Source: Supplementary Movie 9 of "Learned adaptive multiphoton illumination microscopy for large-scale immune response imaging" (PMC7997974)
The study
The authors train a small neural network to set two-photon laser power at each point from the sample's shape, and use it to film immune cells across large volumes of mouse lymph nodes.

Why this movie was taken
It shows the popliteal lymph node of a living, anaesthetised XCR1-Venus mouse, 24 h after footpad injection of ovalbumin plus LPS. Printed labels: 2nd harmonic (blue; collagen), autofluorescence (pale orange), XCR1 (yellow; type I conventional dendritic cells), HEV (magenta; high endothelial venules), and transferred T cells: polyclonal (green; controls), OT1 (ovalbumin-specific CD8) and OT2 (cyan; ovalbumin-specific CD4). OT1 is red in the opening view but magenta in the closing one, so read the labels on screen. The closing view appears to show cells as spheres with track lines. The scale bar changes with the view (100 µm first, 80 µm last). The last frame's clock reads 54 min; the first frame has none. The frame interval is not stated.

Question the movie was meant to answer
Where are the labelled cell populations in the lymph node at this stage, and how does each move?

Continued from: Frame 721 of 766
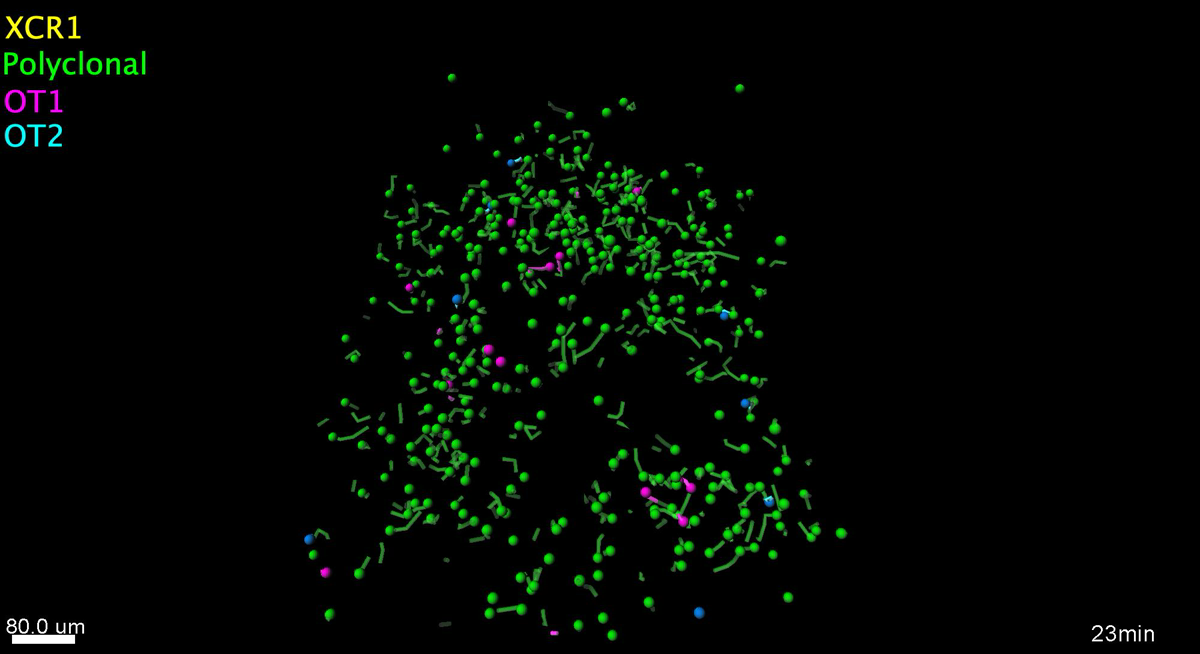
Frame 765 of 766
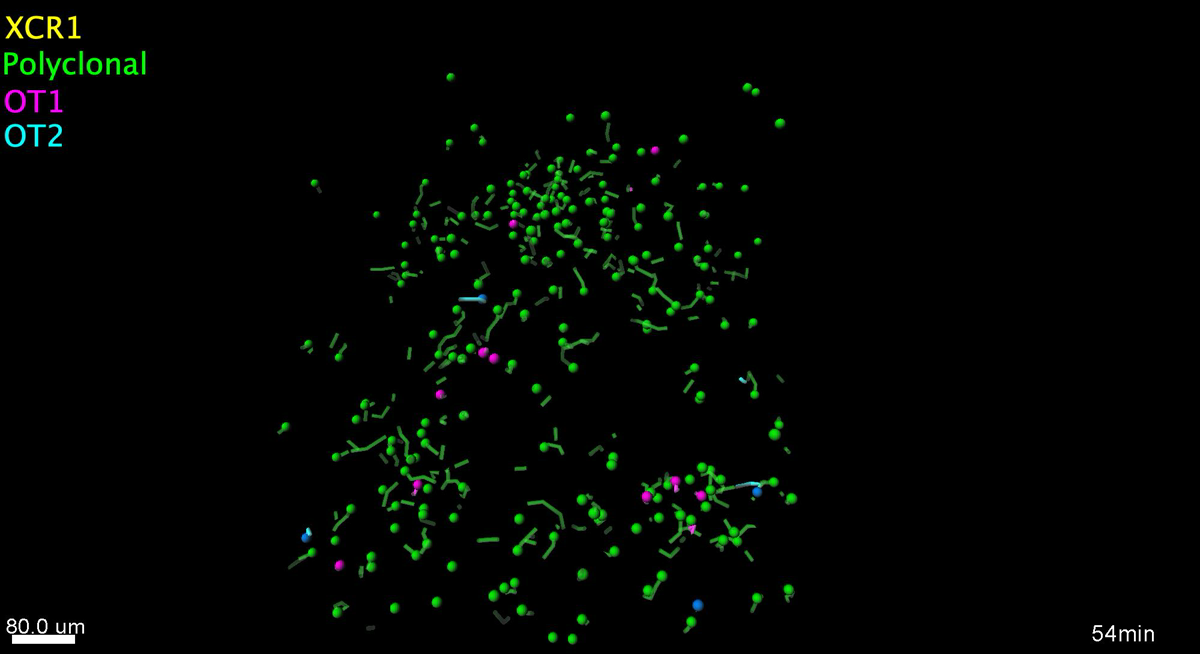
Antigen-specific T cells continue to move less than polyclonal ones, though arrest is neither uniform nor always permanent. From 23 min on, about two thirds of OT1 positions and half of OT2 positions are still held within 12 µm after about 11 min, against roughly a quarter of polyclonal ones after allowing for chance. The OT1 pair at the second territory's margin holds essentially the same spot through 54 min, and the OT1 group in the third reshuffles only locally. An OT1 and an OT2 cell at the node's outer lower margin and an OT2 cell near the lower HEVs also stay within about 10 µm. Comparable slowing of specific CD8 and CD4 cells occurs at 24 h in nodes with abundant viral antigen, also without dendritic cells imaged (PMC6743022). However, a few polyclonal spheres stay fixed too, including one at the node's margin, so stillness alone does not prove recognition.

The OT2 cell at the second territory's upper edge lingers until 43 min, then shifts roughly 30 µm by 49 min and remains mapped at 54 min. It probably released a contact or resumed scanning.

Mapped polyclonal cells fall by over a third, with the largest loss in the upper territory, while OT1 numbers hardly change. With polyclonal signal fading, missed detections are likelier than mass exit, and broken tracks probably underestimate the travel of fast cells.

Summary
The lymph node brings recirculating T cells together with antigen-bearing dendritic cells. At 24 h after ovalbumin plus LPS, the opening views at 0 min show a collagen capsule over layers of autofluorescent cells, probably macrophages. HEVs and most T cells lie deeper. XCR1+ dendritic cells form an arched sheet with at least three linked territories, and the HEVs largely run through the clearings between them. Polyclonal T cells crowd into and beyond these territories; OT1 and OT2 cells are rare, about 18 and 21 against more than 540 polyclonal cells.

From 0 to 54 min the node's layout holds. Polyclonal cells move in many directions with no shared drift, consistent with random scanning. OT1 and OT2 cells move less: after about 11 min, roughly 60% of OT1 and half of OT2 positions are still held within 12 µm, against about a quarter of polyclonal ones after allowing for chance overlap. An OT1 pair stays at the second territory's margin throughout, and an OT1 group in the third shifts only locally. One OT2 cell lingers until 43 min, then shifts about 30 µm by 49 min. Fading HEV and T-cell signals, and a fall of nearly half in mapped polyclonal cells, probably reflect declining detection, not exit or vessel closure.

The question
The movie answers location fairly clearly and movement partly. Frames 177–333 and 625 map the cells, and frames 533 and 609 show the layering: polyclonal cells among and beyond XCR1+ territories, OT1 cells mostly in or beside them with about twice the XCR1+ neighbours of other T cells, and OT2 cells spread much like polyclonal cells. In a cleared node from the same study, 24 h after immunisation, XCR1+ cells form one broad central mass, so the clearings here may partly reflect depth limits. Tissue views at frames 449–531 suggest that XCR1+ territories hold their places while T cells shift, but individual dendritic cells are not tracked. Frames 691–765 show polyclonal cells wandering and many OT1 and OT2 cells confined, with occasional moves. Tracks show only about the last 11 min, so their length is not total travel. Few antigen-specific cells, missed detections, projection and steps of about 3 min prevent reliable speeds; a 45 µm OT1 jump by 11 min bridges missing time points and may be a linking error. Contact with dendritic cells is never shown.

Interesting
1. OT1 cells often sit in groups, including the lasting pair and the third-territory cluster. They might share an antigen-bearing dendritic cell or be recent daughters. Confidence in the grouping is low to moderate, because their spacing is tighter than that of randomly chosen polyclonal cells at only some time points; in either cause it is low. A division dye, faster imaging of dendritic cell contacts and MHC class I blockade would separate these.

2. HEVs on one flank and near the lower pole have few mapped polyclonal cells nearby. Venules might differ in T-cell recruitment, or cells might leave their surroundings quickly. Confidence is low to moderate, because detection may vary with depth. Short-term transfer, clearing the whole node and staining for HEV addressins and CCL21 would test this.

3. OT2 cells are confined almost as much as OT1 cells, yet do not share their closeness to XCR1+ cells. One lingers beside an HEV at an XCR1+ territory's edge, then moves after 43 min; two others, one at the node's margin and one near the lower HEVs, stay put. They may be held by other antigen-presenting cells or a perivascular niche. Confidence is moderate in the behaviour, low in the cause. Calcium reporters, labels for other dendritic cells and MHC class II blockade, with more OT2 cells tracked, could tell.

